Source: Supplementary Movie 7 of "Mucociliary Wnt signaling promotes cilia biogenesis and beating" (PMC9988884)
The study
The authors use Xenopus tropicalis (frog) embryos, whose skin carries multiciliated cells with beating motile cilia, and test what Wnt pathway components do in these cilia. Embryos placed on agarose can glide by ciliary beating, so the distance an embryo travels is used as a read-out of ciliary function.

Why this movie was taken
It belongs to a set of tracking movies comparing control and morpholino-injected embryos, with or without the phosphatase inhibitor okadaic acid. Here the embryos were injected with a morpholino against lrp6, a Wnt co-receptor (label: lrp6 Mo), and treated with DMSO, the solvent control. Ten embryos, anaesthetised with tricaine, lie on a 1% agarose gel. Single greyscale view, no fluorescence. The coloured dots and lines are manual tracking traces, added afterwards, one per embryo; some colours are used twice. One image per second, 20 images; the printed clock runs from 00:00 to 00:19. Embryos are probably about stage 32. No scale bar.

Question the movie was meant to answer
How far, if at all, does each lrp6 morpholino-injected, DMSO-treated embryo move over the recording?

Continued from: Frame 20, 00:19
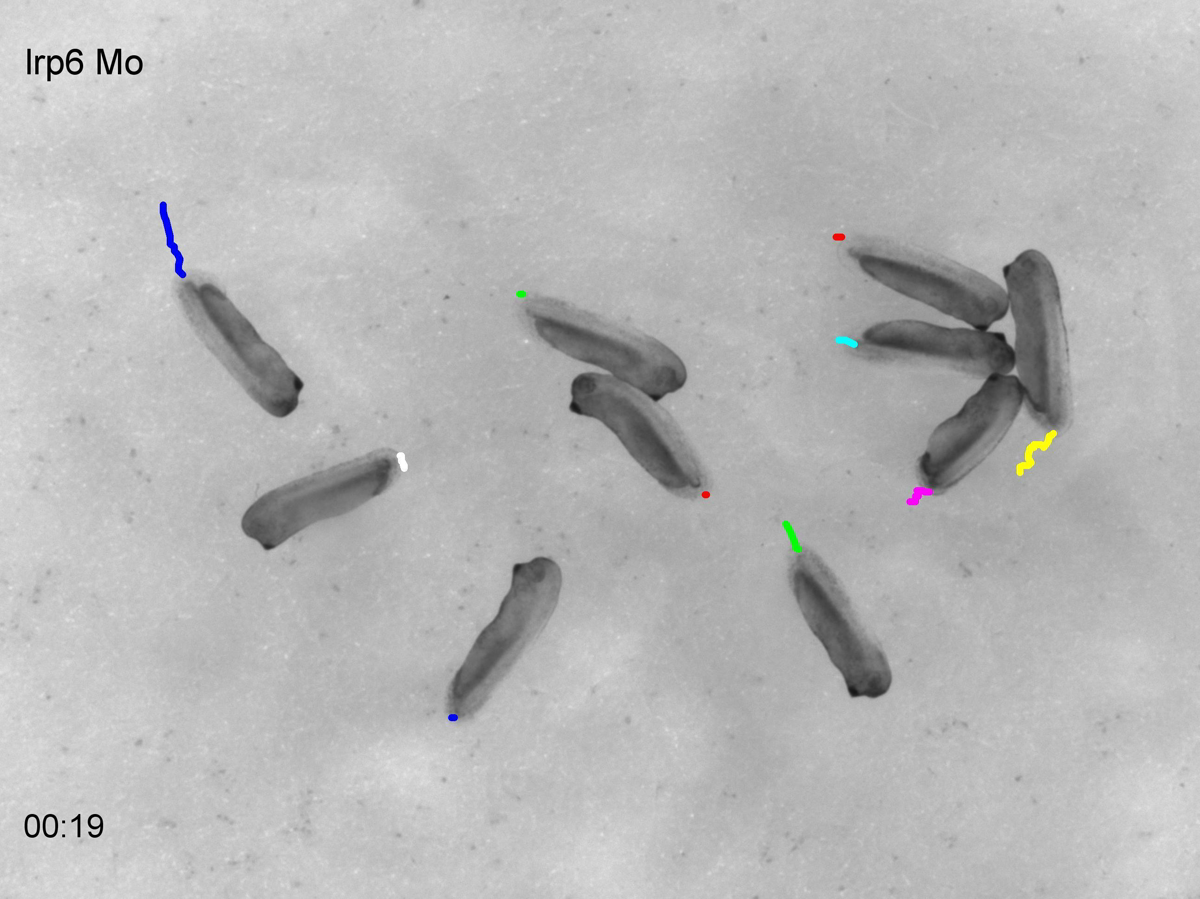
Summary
Multiciliated skin cells can propel a frog embryo when their cilia beat strongly in a shared, tailward direction. Tricaine suppresses muscle-driven swimming, and no body visibly bends, so head-first gliding probably reports ciliary thrust. Lrp6 depletion lowers Wnt reception; these embryos still have a head, trunk and tail, but move very unequally. By 00:03 the far-side isolated embryo and another lone embryo had advanced head-first. The lone one then stalled, while the far-side one glided on smoothly, curving toward its ventral side until 00:19. In the group of four, the long embryo crept past its neighbours' heads, nearly paused around 00:10, and from about 00:13 resumed with its tail swinging outward; all four then shifted together, faster each second, probably by pushing or dragging. One isolated embryo only pivoted about its fixed cement gland. The touching pair and the last isolated embryo hardly moved. Cilia are not resolved, so fewer cilia, slow or misaligned beating and adhesion to the agarose all remain possible.

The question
Comparing 00:00 with 00:19, net body displacement is about 35% of body length for the far-side embryo, 23% for the long one (its tail nearly 30%, partly sideways swinging), 17% for the short one, 11% for the early mover, 9% for the middle embryo of the group and 7% for its upper neighbour. The pivoting embryo's tail moved 9% while its head stayed in place. The last isolated embryo and the touching pair stayed within about 1%. Distances are in body lengths because there is no scale bar, and contact confounds the group. By the tail marks, the median here is about a tenth of a body length; in the companion control-morpholino recording it is about one, and with lrp6 morpholino plus okadaic acid about 0.6. This fits a gliding defect that phosphatase inhibition eases, though each is a single recording of ten embryos.

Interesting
First, the far-side embryo turned about 18 degrees toward its ventral side while gliding untouched. This could mean patchy or misaligned multiciliated cells, or uneven friction. The turn is clear, its cause uncertain, and several control embryos curve as much or more, so turning alone does not mark the knockdown; imaging cilia and bead flow along both flanks would help.

Second, one isolated embryo rotated five to six degrees about its cement gland. The gland was probably stuck by its mucus; stimulation of the gland by pressing it or pulling its mucus is known to stop tadpole swimming through nerves (PMC5669369), but here the hold would be purely mechanical. At least one control embryo also swings its tail about a nearly fixed head, so tethering can hide ciliary thrust in either group. Likewise the early mover gained nearly all its distance in two seconds and never restarted: it may have lost thrust or stuck, or the start may be left over from handling. Removing the glands, a settling period and high-speed imaging of beating would test both.

Third, embryos in the group shifted together late on while neighbours elsewhere stayed put. Weak thrust may be hidden by contact, or the long glider may drag its neighbours. I favour joint pushing, with low to moderate confidence; separating them and tracking each alone would decide.

